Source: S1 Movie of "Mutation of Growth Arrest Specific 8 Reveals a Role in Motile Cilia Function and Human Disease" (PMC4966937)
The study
Gas8 is the mouse relative of DRC4, a Chlamydomonas protein of the nexin-dynein regulatory complex, a structure that links neighbouring microtubule doublets in motile cilia and flagella. The authors made mice with a genetrap insertion in Gas8 (Gas8 GT) and asked what the gene does in motile and primary cilia. They also tested variants found in human patients.

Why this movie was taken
It is the wild-type (Gas8 WT) control, to be compared with a separate movie of Gas8 GT trachea. Strips of freshly dissected mouse trachea were kept in warm medium (37°C) and filmed live by differential interference contrast (DIC) with a 60x water objective. There is no stain or fluorescent marker; the image is greyscale, in a single panel. The cilia filmed are those on the tracheal epithelium. Captured at 240 frames per second and played at 30 (8 times slower than real time); 250 frames are about 1 s of real time. No clock or scale bar is visible in the frames supplied.

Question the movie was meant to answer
How do the cilia on wild-type trachea move, if at all, in rate and in shape of movement?

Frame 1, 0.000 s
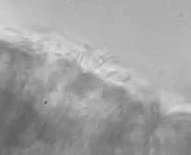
The airway lining seen here is a sheet of epithelium whose multiciliated cells each carry a few hundred motile cilia, interspersed with secretory cells. In the intact airway these cilia sweep mucus and trapped particles toward the throat. Inside each cilium, ATP-driven dyneins slide neighbouring microtubule doublets past each other. The nexin-dynein regulatory complex, which includes Gas8/DRC4, links the doublets, helping to turn sliding into bending and to coordinate the dyneins. From other work, a healthy beat has a fairly straight, fast effective stroke and a curled recovery stroke, and mouse airway cilia at 37°C beat at about 19 Hz with a wide spread (19.2 ± 7.2 Hz, PMC9178357), so each cycle should span roughly 9 to 20 frames at this capture rate. With Gas8 intact, this strip sets the normal rate and waveform against which the mutant will be judged.

The epithelium is seen edge-on, its cell bodies forming the dense tissue below a pale ciliary fringe that projects into the medium. Over the central cells the cilia resolve as fine, curved strands leaning along the surface at differing angles, consistent with cilia caught at different points in a stroke. Farther along, the fringe blurs or thins, probably from focus or sparser ciliated cells. One frame cannot show whether they are beating.

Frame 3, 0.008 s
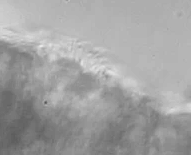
The cilia are beating: the fringe over the central cells and the slope beside them changes shape within two frame intervals, while the texture of the cell bodies beneath stays put, so drift of the strip does not explain it. On the slope, looped, curved cilia give way after 4 ms to a raised, rounded bundle, and by 8 ms the fringe there lies lower and closer to the cells. Over the crest, strands stand more upright, while cilia at the far upper end still lie along the surface and change less. Neighbouring groups therefore seem to be at different phases, which would fit metachronal coordination but does not yet show a travelling wave.

At about 19 Hz, 8 ms is roughly a sixth of a cycle, so dynein-driven sliding is probably being converted rapidly into bending. Stroke direction and rate remain unclear, and the finer strands now seen may partly reflect video compression.

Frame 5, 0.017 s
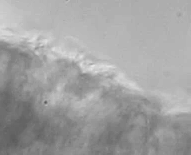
The crest cells have now carried their cilia from extended to folded down, probably through an effective stroke. At 13 ms their cilia stand as nearly parallel, upright strands with tips arching toward the slope, and one at the crest's edge is sharply hooked. By 17 ms most lie low, leaving only a faint arc above, perhaps cilia out of focus. That drop within about 4 ms suggests dyneins on one set of doublets sliding together, with the nexin-dynein links helping to convert sliding into a bend; sideways movement out of the focal plane could contribute.

The slope cilia, which lowered earlier, now lie flatter with tips pointing downslope, while cilia just above the crest have begun to lift. The phase therefore appears to pass from slope to crest to upper neighbours, strengthening the case for metachrony. If the stroke is downslope, this wave runs against it (antiplectic). No group has clearly completed a cycle, so the rate remains unmeasured.

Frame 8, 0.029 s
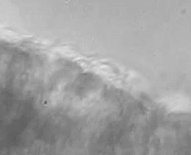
The slope cilia have reversed from folded to rising, probably by passing through a recovery stroke. They lie flat at 17 ms and draw into a short, compact bundle against the cells at 21 ms, as expected if they curl back or swing partly out of the focal plane. By 25 ms they lift with tips still arching downslope, and by 29 ms they form a taller, rounded fan. Cilia at the foot of the slope also rise. Dynein activity has probably switched to the opposing doublets, with the nexin-dynein links helping to time that switch.

Crest cilia stay mostly low, their strands leaning along the surface, while the upper neighbours settle flat after lifting earlier. The lower cilia thus lead and the upper ones follow, further supporting an upslope wave. The slope fan resembles the raised bundle at 4 ms, but one similar outline, possibly reached in a different part of the stroke, is not a reliable measure of the period.

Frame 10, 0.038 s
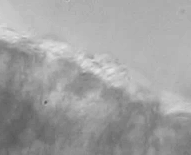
The slope cilia have come down from their raised fan, probably completing an effective stroke. The fan is already smaller and blunter at 33 ms, and by 38 ms only faint, low material remains against the cells of the lower slope. Its shrinking toward the lower slope fits a downslope sweep, though movement out of focus could exaggerate the loss. The whole fall takes about 8 ms.

As the lower slope empties, the crest cilia change from strands lying along the surface to a thicker tuft of parallel, oblique strands, so they are lifting in concert. Their upper neighbours also thicken and rise slightly. This again puts the slope ahead of the crest, as expected for an upslope metachronal wave.

A first cycle closes here: cilia at the foot of the slope are back very close to their posture at the start, and the slope cilia roughly so, after about 38 ms. That is near 27 Hz, if one cycle can be trusted. The similar raised outlines at 4 and 29 ms were therefore probably different parts of one cycle. The crest and the cells above it have not yet returned to their first posture, so they may be slower or only later in the cycle.

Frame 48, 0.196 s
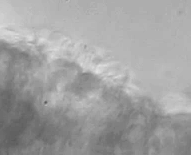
The cilia are still beating vigorously, and their cycles can now be timed. Crest and slope cilia start extended at 159 ms, fold downslope by 167 ms, stay low with hooked strands at the crest through 175 ms, and stand up as nearly parallel curved strands by 184-188 ms. The slope cilia are back near their 159 ms posture by 196 ms, about 38 ms or 27 Hz. The crest cilia are then still more upright; their closest earlier match is about 46 ms back, near 22 Hz, and cells above the crest are similarly slow. Neighbouring groups therefore do not share one rate, and the faster ones exceed the mean of about 19 Hz reported for mouse airway at 37°C, though not its spread (PMC9178357).

The fall takes about 8 ms, probably the effective stroke, while the low, curled phase fits recovery. Dyneins on opposing doublets probably alternate, with intact nexin-dynein links helping shape each bend. The slope no longer leads: slope and crest lift within about 5 ms of each other, with the lowest slope cilia roughly half a cycle out of step. A steady upslope wave is thus doubtful. The cell bodies have not shifted, so the tissue appears stable and the wide beat is sustained.

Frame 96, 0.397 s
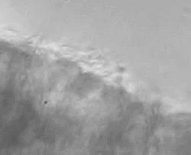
The cilia are holding a steady, wide beat, so dynein drive and its switching between opposing doublets have probably not faded. A second cycle runs from an extended posture at the crest's edge at 359 ms, through low, downslope-folded cilia at 368-376 ms, to a similar though not identical posture at 397 ms, so it had probably not quite closed. The crest's closest earlier match is about 46 ms back, while cilia at the foot of the slope repeat after about 38 ms. The rate therefore still rises along the strip, from about 22 Hz at the crest to near 27 Hz at the foot. Warm medium with little mucus load may help keep the beat fast, and cell-to-cell differences in dynein drive could set the gradient.

The order of the cells has also changed. Cilia above the crest stand up around 372 ms, after the crest has folded; the lower slope extends by 384-388 ms and the crest fans at 388-393 ms, but the mid-slope now follows the crest by about 8 ms instead of leading it. With unequal rates such slippage is expected, so coordination here is local and no single upslope wave is established. The rising slope bundle is blurred, suggesting part of its sweep leaves the focal plane. The cell bodies have not moved.

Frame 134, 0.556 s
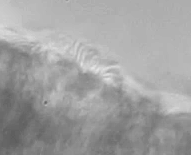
The cilia have kept the same beat, and this cycle shows its two-part shape more clearly. Crest cilia lie low and downslope from 526 to 535 ms, then rise through 543-556 ms as nearly parallel, curved strands. Their bases swing toward upright first while their tips trail downslope, as expected for a recovery stroke in which a bend travels from base to tip. Recovery therefore probably includes this rise as well as the low phase I assigned to it earlier.

The drop is much faster: upright crest cilia at 518 ms are low by 522 ms. This asymmetry favours a downslope effective stroke, though folding out of the focal plane could mimic part of it. Intact nexin-dynein links probably help limit sliding so that it becomes these different bends.

The crest cilia return closest to their 514 ms posture, after about 42 ms or 24 Hz, while slope and foot cilia repeat after about 38 ms, near 27 Hz. Slope cilia extend around 530-535 ms, before the crest, so the slope leads again after having lost that lead. The beat shows no visible fatigue.

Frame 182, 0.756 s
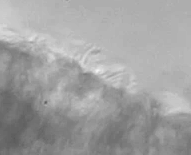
The cilia keep their rapid, wide beat, with no sign that dynein drive is fading. Crest cilia lean downslope at 718 ms, stay low with hooked strands through 727-735 ms, lift by 743-748 ms and spread into a tall fan at 752 ms. By 756 ms the fan is breaking up and tipping downslope, but its crest strands are still more upright than at 718 ms, so this crest cycle again takes about 42 ms, near 24 Hz, while the slope repeats after about 38 ms. Similar curvature along neighbouring strands suggests closely matched sliding within each bundle, which intact nexin-dynein links probably help maintain.

Lower-slope cilia extend around 735 ms, again ahead of the crest. However, cilia above the crest rise at 743-748 ms, just before its fan rather than after it as in the opening cycle. Those upper cells beat more slowly, needing about 46 ms or more per cycle, so they slip against the crest and need not belong to its wave. Coordination within a group is thus close, but between groups it is probably loose.

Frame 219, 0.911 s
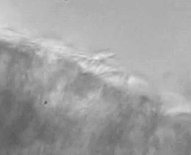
The cilia still beat at full rate and width near the end of this second, so ATP supply and dynein switching have probably held steady. The tissue beneath stays in place. Crest and slope cilia return close to their 873 ms posture after about 38-42 ms, near 24-26 Hz, and foot cilia keep to about 38 ms.

The slope cilia sweep from extended to pressed along the cells between 873 and 885 ms. They then gather into a rounded, curled tuft at 894-898 ms and re-extend by 906-911 ms. A shorter fall than return supports a downslope effective stroke and curled recovery, the bending that intact nexin-dynein links probably help shape.

The slope flattens first, at 877 ms, then the crest at 881 ms, while cells above the crest stand their cilia up around 885 ms. In this cycle the upslope order is therefore complete, but because the upper cells beat more slowly it may be a passing alignment of phases. No particle track shows net transport.

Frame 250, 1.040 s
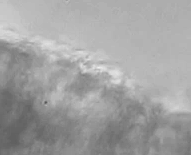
The cilia finish this second still beating widely, so dynein drive and its switching have probably not faded. Slope cilia return close to their 1.002 s posture at 1.040 s, about 38 ms or 27 Hz, while the crest cilia match their posture some 42-46 ms earlier, near 23 Hz. The cell bodies stay put.

This cycle weakens my stroke assignment. Crest cilia rise quickly, from low at 1.007 s to a fan of nearly parallel, curved strands by 1.015 s, but come down gradually, still raised at 1.027 s and leaning downslope through 1.032-1.036 s. The fast drop I used to argue for a downslope effective stroke is therefore not consistent. In mouse trachea the effective stroke is only about 1.2 times as fast as recovery (PMC7590254, measured at 23-28°C), so speed is a weak guide in any case. The stroke could be upslope, or out-of-plane bending may distort the timing.

The slope arches at 1.007 s, the crest stands by 1.011-1.015 s and the cilia above lift by about 1.019 s, so this cycle again runs upslope, but whether it is antiplectic or symplectic remains open. The matched curvature of neighbouring strands fits intact nexin-dynein links, though only the mutant comparison can test Gas8's role.

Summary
Each multiciliated cell of the airway lining bears many motile cilia. Inside them, dyneins slide neighbouring microtubule doublets, and nexin-dynein links, which include Gas8, help turn sliding into bending. This is known from other work; the movie shows only the resulting motion.

The cilia beat throughout. They changed posture within 8 ms, and the slope cilia went from flat at 17 ms to a raised fan at 29 ms. The rate differed along the strip: about 22 Hz above the crest, 24 Hz at the crest, 25-26 Hz on the slope and 27-28 Hz at its foot (cycles of about 46, 42, 38-40 and 36-38 ms). The amount of motion stayed level from start to end above an almost motionless cell layer. Dynein drive and its switching therefore probably did not fade.

The slope led the crest by about 13 ms in the opening cycles, lost that lead near 0.16-0.20 s, followed the crest by about 8 ms near 0.36-0.40 s, and led again in the later cycles examined. An upslope metachronal order therefore appeared repeatedly but was not locked. Strands within a bundle curved alike, so their bending was probably well matched. Which phase is the effective stroke stayed unresolved.

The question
Wild-type tracheal cilia do move: they beat continuously, with wide, repeated bending, at about 25 Hz overall and 22-28 Hz depending on the cells. Each cycle takes cilia from low, downslope-leaning and often hooked postures (727-735 ms, 1.007 s) to a fan of nearly parallel, curved strands (184-188 ms, 752 ms, 1.015 s) and down again.

The movie answers clearly that they beat, and fairly clearly how fast, though in one strip. It answers the shape only partly. Edge-on overlap and blur prevent tracing one cilium through a cycle, and the effective and recovery strokes cannot be assigned securely. It cannot show what Gas8 contributes without the mutant movie.

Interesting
1. The beat is above the mean for mouse airway at 37°C, 19.2 ± 7.2 Hz (PMC9178357), though mostly within that spread. Warm medium and little mucus load could explain this. I am fairly sure of the rate here, but not that it is typical. Film several strips and mice at controlled temperature and viscosity, and take spectra at many cells.

2. Cells a short way apart beat at different rates, so their order drifts: cilia above the crest rose just before its fan at 743-748 ms, yet after it at about 1.019 s. Fluid coupling may be too weak at this curved, cut edge to hold cells with different intrinsic rates in step. Confidence is high for the rate difference, moderate for the drift and low for its cause. Map rate and phase from face-on views, and track beads to find flow direction and tell antiplectic from symplectic waves.

3. Stroke timing varies more than the period: a fast fall at 518-522 ms, a gradual one at 1.015-1.036 s. Over 24 cycles the crest fringe fell in about 17 ms and rose in about 22 ms on average, a small asymmetry. Bend shape may vary independently of rate, or strokes may leave the focal plane. Confidence is low. Trace isolated cilia in three dimensions at higher frame rates.

